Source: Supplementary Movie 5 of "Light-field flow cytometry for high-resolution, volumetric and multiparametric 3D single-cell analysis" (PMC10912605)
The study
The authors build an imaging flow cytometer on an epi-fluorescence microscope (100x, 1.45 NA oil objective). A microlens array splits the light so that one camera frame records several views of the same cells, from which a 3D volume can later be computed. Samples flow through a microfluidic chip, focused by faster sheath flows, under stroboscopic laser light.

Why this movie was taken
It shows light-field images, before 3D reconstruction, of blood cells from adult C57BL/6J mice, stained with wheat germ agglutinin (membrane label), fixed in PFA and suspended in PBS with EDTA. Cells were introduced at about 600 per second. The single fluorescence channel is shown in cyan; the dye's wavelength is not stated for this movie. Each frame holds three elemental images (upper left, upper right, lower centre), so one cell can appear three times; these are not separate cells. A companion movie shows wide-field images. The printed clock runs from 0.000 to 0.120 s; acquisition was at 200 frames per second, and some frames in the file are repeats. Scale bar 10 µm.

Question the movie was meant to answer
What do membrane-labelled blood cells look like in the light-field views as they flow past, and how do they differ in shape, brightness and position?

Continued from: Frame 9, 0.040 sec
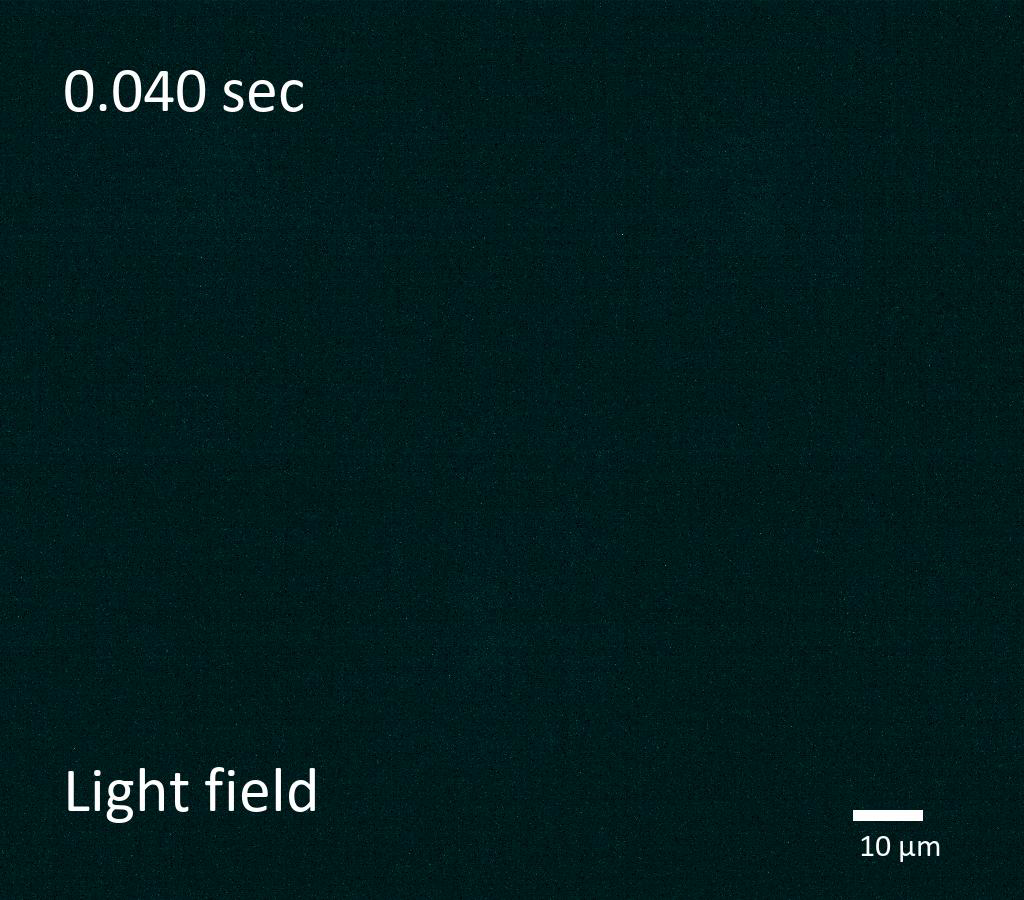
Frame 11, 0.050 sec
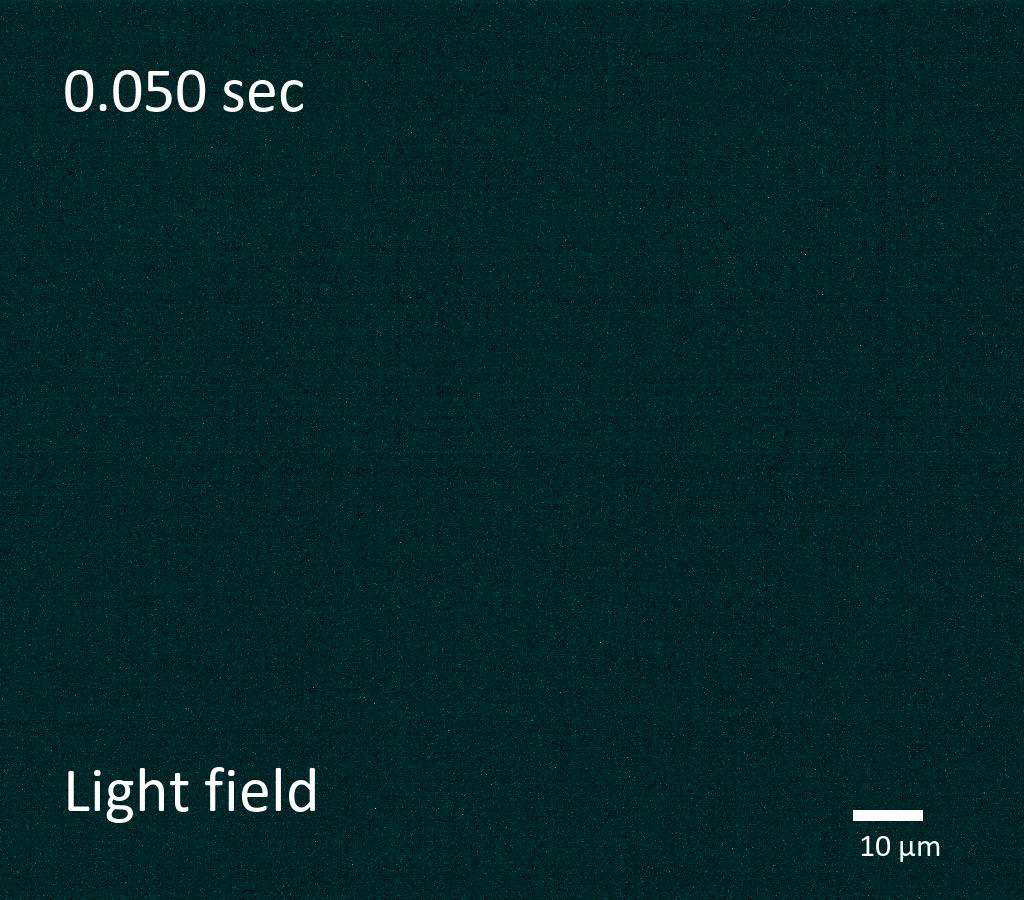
No labelled cell is recorded at 0.045 or 0.050 s, so the blank now spans three consecutive exposures. At the measured flow speed this would require well over 100 µm of channel without any labelled cell, in focus or out, beginning just when an upstream cell was due at mid-field. Three unlit exposures explain this more simply. The companion wide-field movie of the same kind of blood sample goes blank for exactly three frames at a time, about every 47 ms, which also points to the recording or a regular pulsing rather than to the cells.

The run therefore gives no support for cells travelling in clumps. Uneven mixing, settling of dense erythrocytes or WGA crosslinking may occur, but this blank does not report them.

The remaining haze at 0.045 s is a weaker copy of the same unshifted pattern and has almost gone by 0.050 s, as fading residual camera signal would. The even background rise at 0.050 s comes with coarser grain, so display scaling explains it better than released lectin.

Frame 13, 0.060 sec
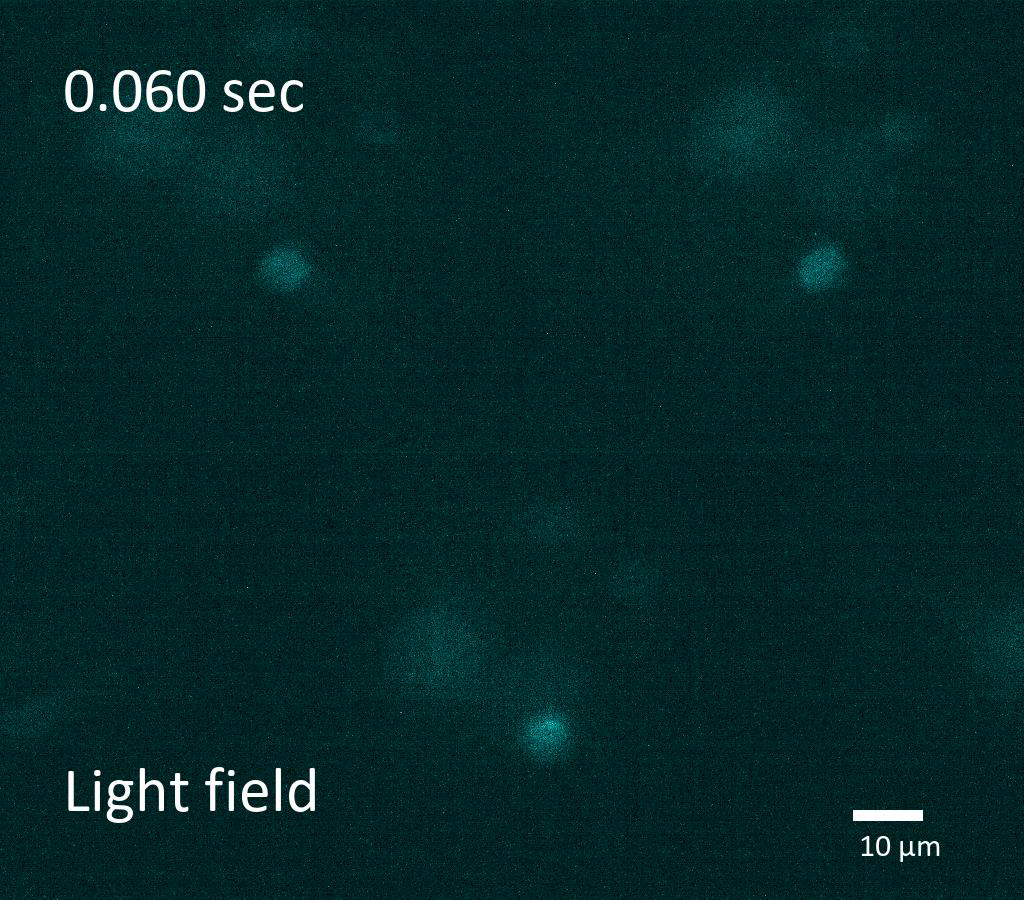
Fixed cells are recorded again at 0.055 s, when a few weakly lit ones appear, and at least six are present by 0.060 s. One cell at 0.055 s is already well downstream, so it should have been in view at 0.050 s; its absence then supports an unlit exposure over an empty channel. A near-focus cell seen upstream at 0.055 s has moved about 38 µm to the downstream edge by 0.060 s, while the other main cells at 0.060 s are new.

One compact cell, about 6 µm across, is nearly round from the lower viewpoint but oval in the upper views, with differently tilted outlines. Oblique viewing could produce these ovals without tilt, so its size suggests an erythrocyte but a small lymphocyte remains possible. WGA is brighter along one side in the lower view, probably where membrane runs along the line of sight, though a denser sugar patch or light from the overlapping blurred neighbour could contribute.

Two broad glows, each about 13-15 µm across, come from cells whose views are spaced almost identically, so they lie at similar depth and are similarly defocused. One is clearly brighter in comparable light, so it probably carries more bound lectin or membrane, as a leukocyte might; overlapping erythrocytes are the alternative.

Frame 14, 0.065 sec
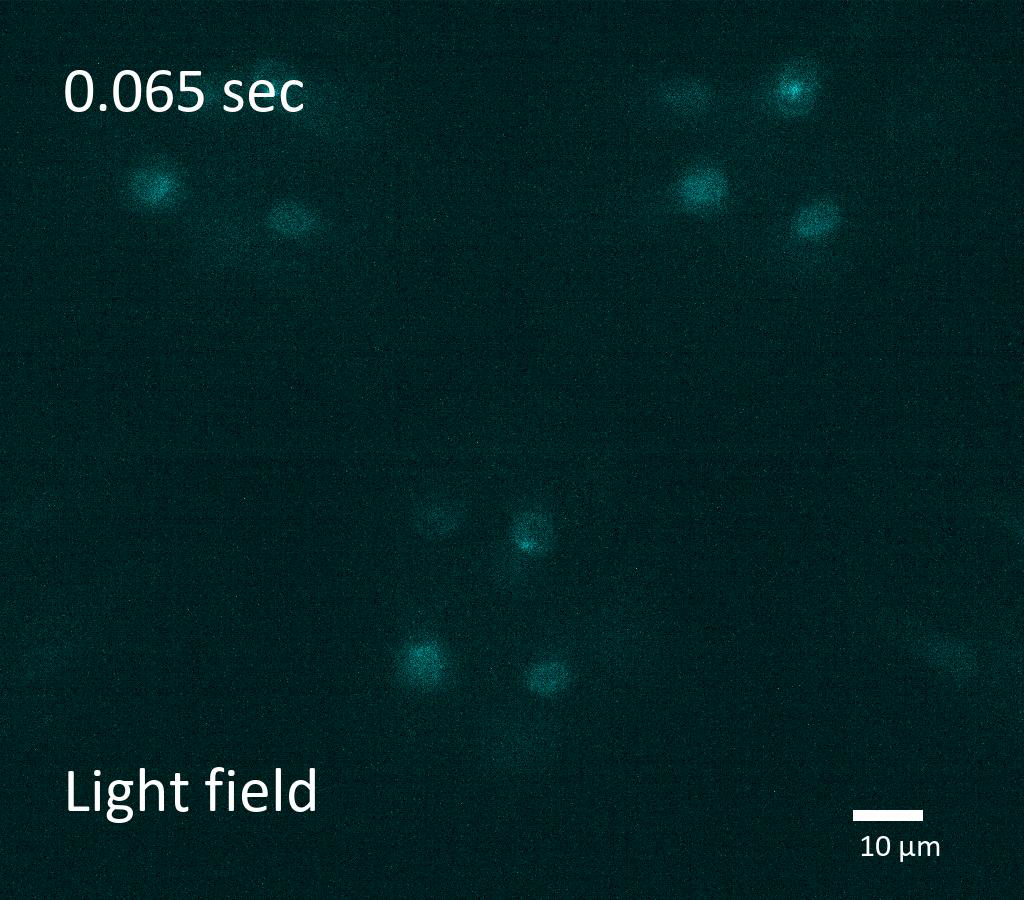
The flow has replaced the 0.060 s group with at least four fixed cells, and one of them carries a concentrated patch of WGA signal. From the lower viewpoint this cell, 5.5-6 µm across, shows a membrane-like rim around a darker interior, with a spot about 1-2 µm wide at its edge. From the upper right the spot lies near its centre, and the upper left view is largely hidden by the clock. This shift suggests the spot sits above or below the cell's midplane. An attached or passing platelet, a membrane fold or a lectin cluster could explain it.

Another cell, about 6 µm across, repeats the tilted ovals of the 0.060 s cell, but its view spacing and neighbours differ, so it is probably a new cell. Two similar cases could reflect discs aligned by flow, or a view-dependent optical stretch, which makes the earlier tilt reading less certain.

The other bright cell has the widest view spacing, so its soft halo probably reflects defocus.

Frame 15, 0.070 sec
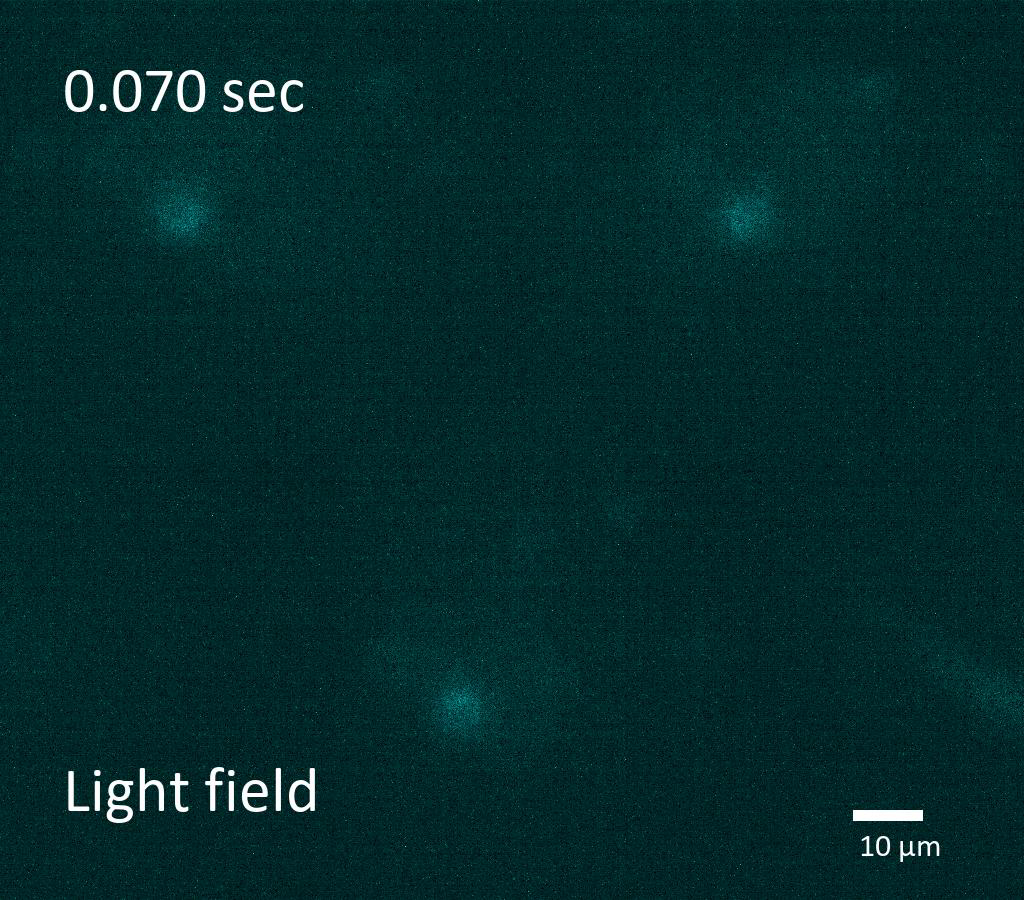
The flow has replaced most of the crowded group with one clearly labelled fixed cell and a few faint ones. This cell lies within 6-8 µm of where the bright, haloed cell sat at 0.065 s, but it is a new arrival: the haloed cell itself is now a trace about 39 µm downstream, recognised by its view spacing and dimmed by weak edge light. Faint patches in the lower view at the former positions of other cells are probably residual camera signal.

The new cell's core is about 6-7 µm across with a soft halo, nearly round from all three angles. Its view spacing, wider than in any of the main 0.065 s cells, places it farther from focus, so the missing rim says little about its membrane. An erythrocyte or a leukocyte would fit.

A barely visible cell in all three views has much narrower spacing, placing it on the other side of focus. It lies well downstream, where light is weak, and allowing for this it differs from the main cell only about twofold. Its dimness therefore does not single it out as sparsely labelled or as a platelet. Broader haze around the main cell suggests other cells even farther from focus.

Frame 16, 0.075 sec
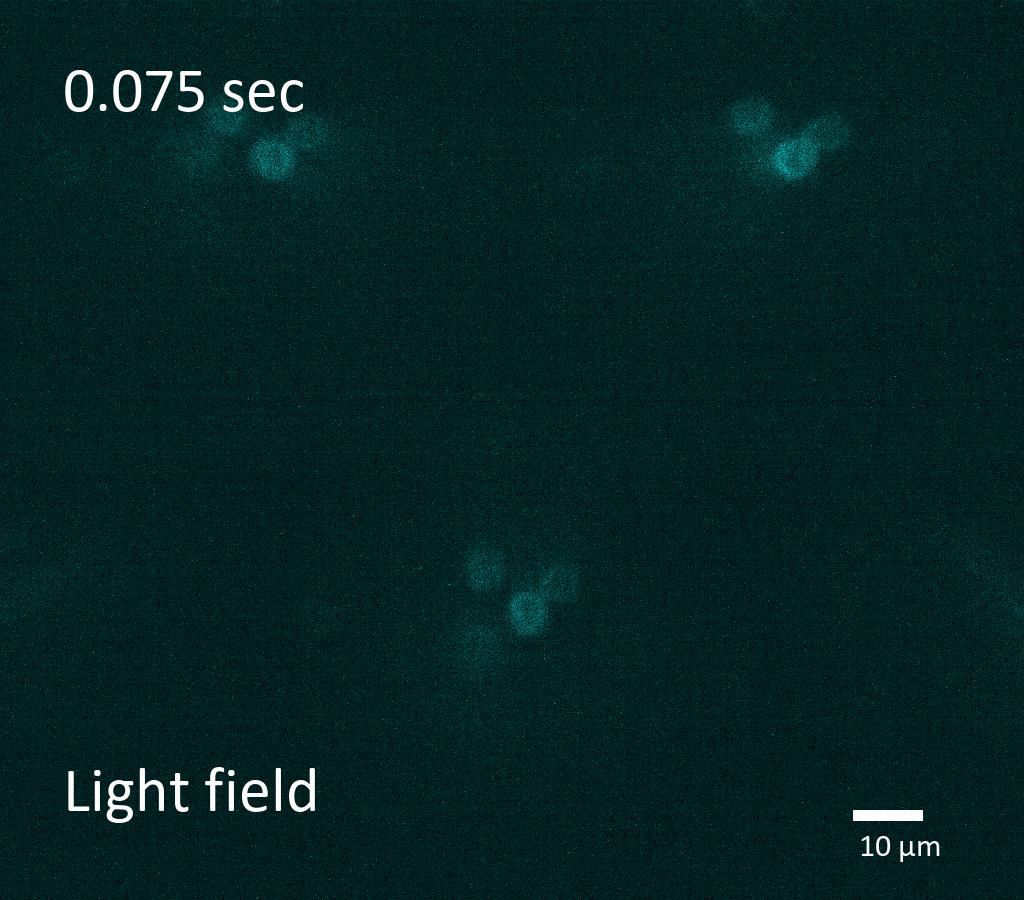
The flow has replaced the defocused cell with a close trio of fixed cells, each about 6 µm across, plus one blurred cell. The trio's view spacings are almost equal, so these cells share a depth near focus, allowing the cleanest comparison of WGA signal so far. One is clearly brighter and has a membrane rim around a paler interior from all three viewpoints. Its companions are similar in size but dimmer and more evenly filled. Defocus cannot explain this contrast, so the bright cell probably carries more lectin-binding sugar or membrane. A small lymphocyte or a heavily labelled erythrocyte would fit.

One companion lies about one cell diameter away in every view, so true contact, perhaps through lectin crosslinking, is plausible. The other stays separate.

The bright cell and a companion are stretched similarly within the lower view, suggesting an optical contribution and weakening earlier readings of oval outlines as tilt alone. The blurred cell's wider spacing places it at another depth.

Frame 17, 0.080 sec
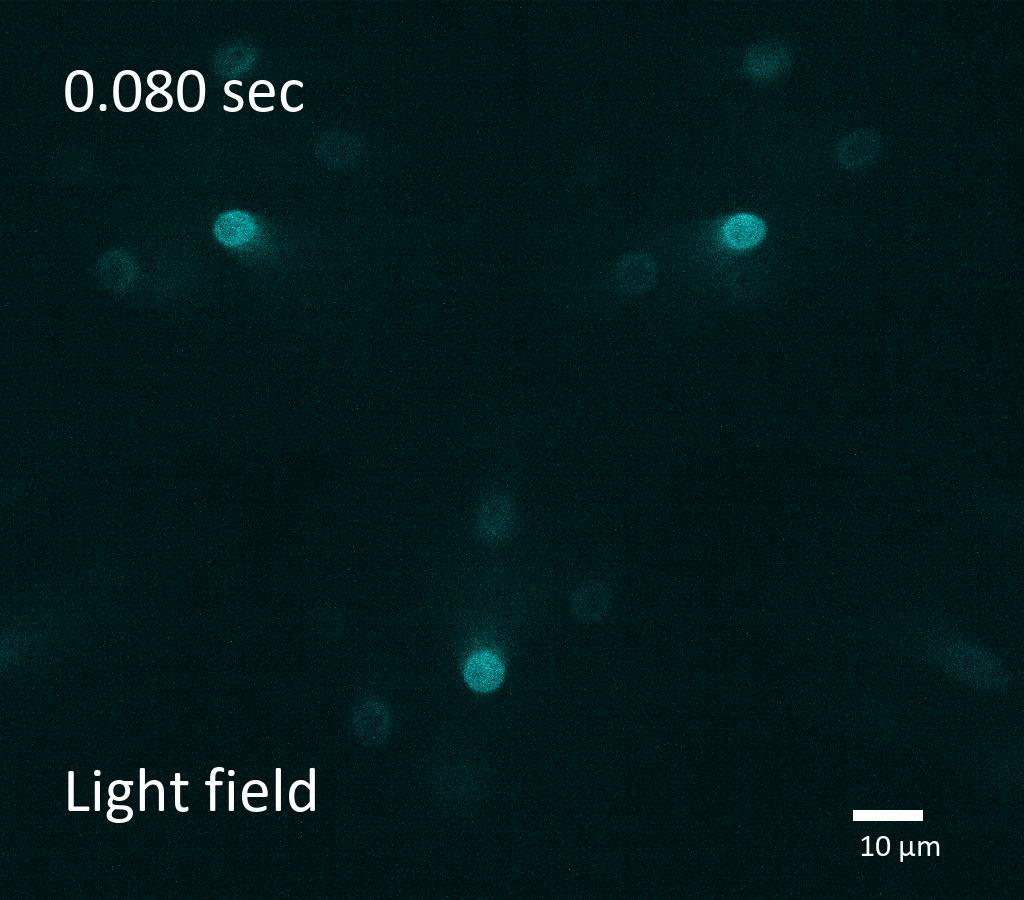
The flow has replaced the trio with four distinct fixed cells plus fainter haze, and they differ strikingly in lectin labelling. One of the four was a faint cell at the upstream edge at 0.075 s and has moved about 38 µm. One crisp cell, about 6 µm across, is six to ten times brighter than two similar-sized neighbours at only slightly different depths. Those two show a faint WGA rim around a darker interior, as expected for erythrocytes with label confined to the membrane. Their rims remain resolved, so defocus does not explain the contrast. They lie away from mid-field in weaker light, which explains part of it, but about two- to sixfold remains. The bright cell's signal fills its outline, so it probably has more surface sugar or folded membrane, or lectin that entered a leaky fixed cell. A small lymphocyte fits, though identity needs a lineage marker.

The bright cell is nearly round from below while the uppermost dim cell is clearly oval there. A shared optical stretch cannot fully explain both, which leaves room for tilt or real shape differences.

The bright cell's halo shifts inward in all three views, suggesting defocused labelled material on the other side in depth from the 0.015 s glow, or an optical aberration.

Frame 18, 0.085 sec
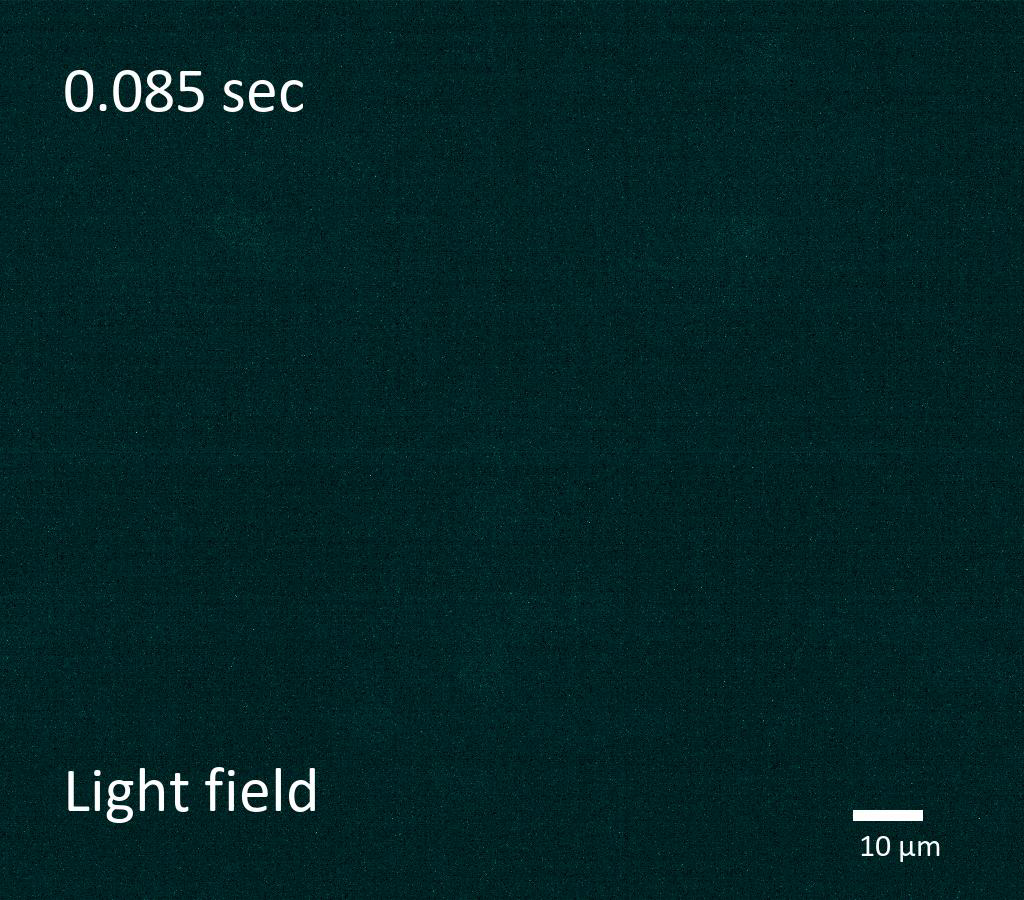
No labelled cell is recorded at 0.085 s, and again an unlit exposure explains this better than an empty channel. The rimmed cell upstream at 0.080 s should have moved about 38 µm to the downstream part of the field, where cells of its brightness remain detectable, yet nothing appears there. The frame therefore does not show cells leaving, and cannot tell whether heavier WGA labelling affects sticking to the channel wall.

The faint haze repeats the 0.080 s pattern in all three views without any shift and at a few per cent of its brightness. Flowing cells could not hold those positions, so this is residual signal from the previous image rather than a strongly defocused cell.

Five of the 18 time points are now blank, but blanks of this kind are no evidence for clustered delivery. The even background rise comes with coarser grain and reflects display scaling rather than released lectin.

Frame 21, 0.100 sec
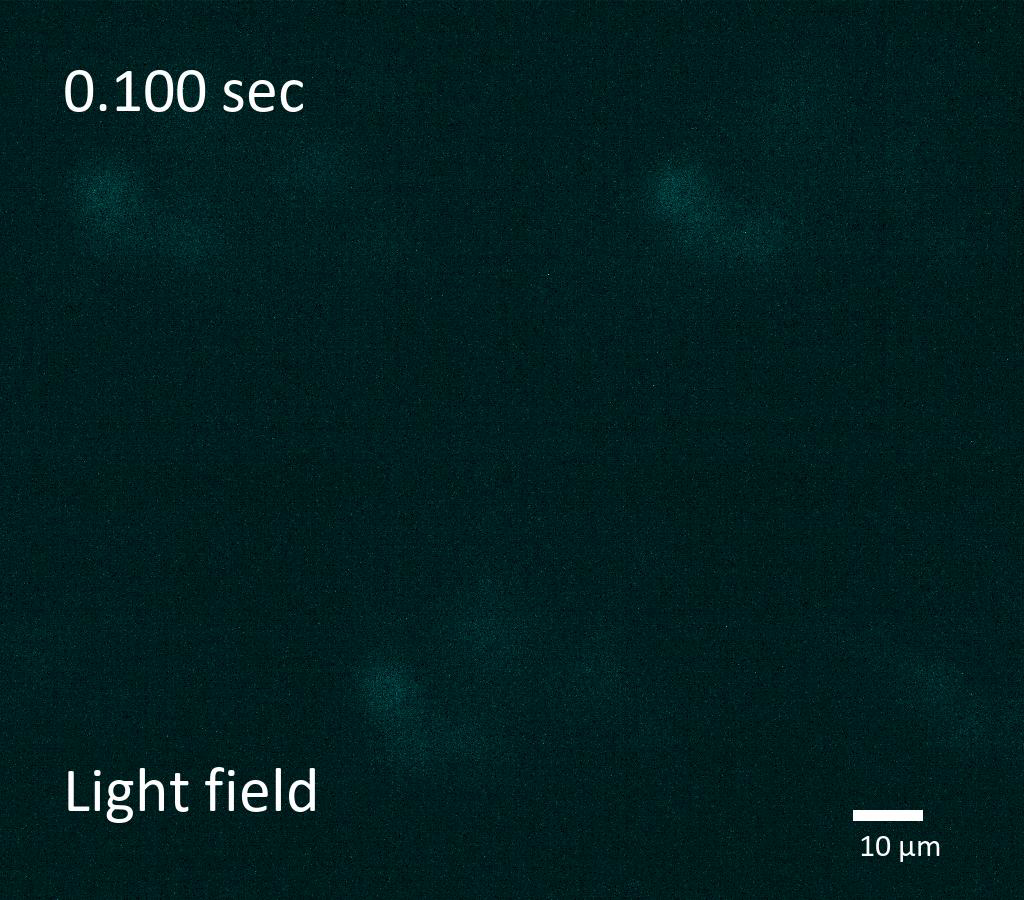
Fixed cells are recorded again at 0.100 s, as a small, weakly lit group, after blank exposures at 0.090 and 0.095 s. This second blank also lasted three frames and began 45 ms after the first. Such regularity, matching the companion wide-field movie, does not suit loosely clustered cells; missed illumination is the simplest cause, with regular pulsing of the flow as an alternative.

The brightest arrival has a soft core about 7-8 µm across without a membrane rim. A dimmer, broader cell lies beside it, with a third source probably between them. The views of the bright and the outer dim cell are spaced almost equally, so they lie at similar depth. They could be attached, perhaps by lectin crosslinking, or simply be neighbours. Defocus hides their true shapes, so an erythrocyte or leukocyte would fit either one. Fainter haze suggests further cells, but a dim patch beside the lower view may be a partial extra view of the same group.

The background is again set by display scaling, so its fall says nothing about free lectin.

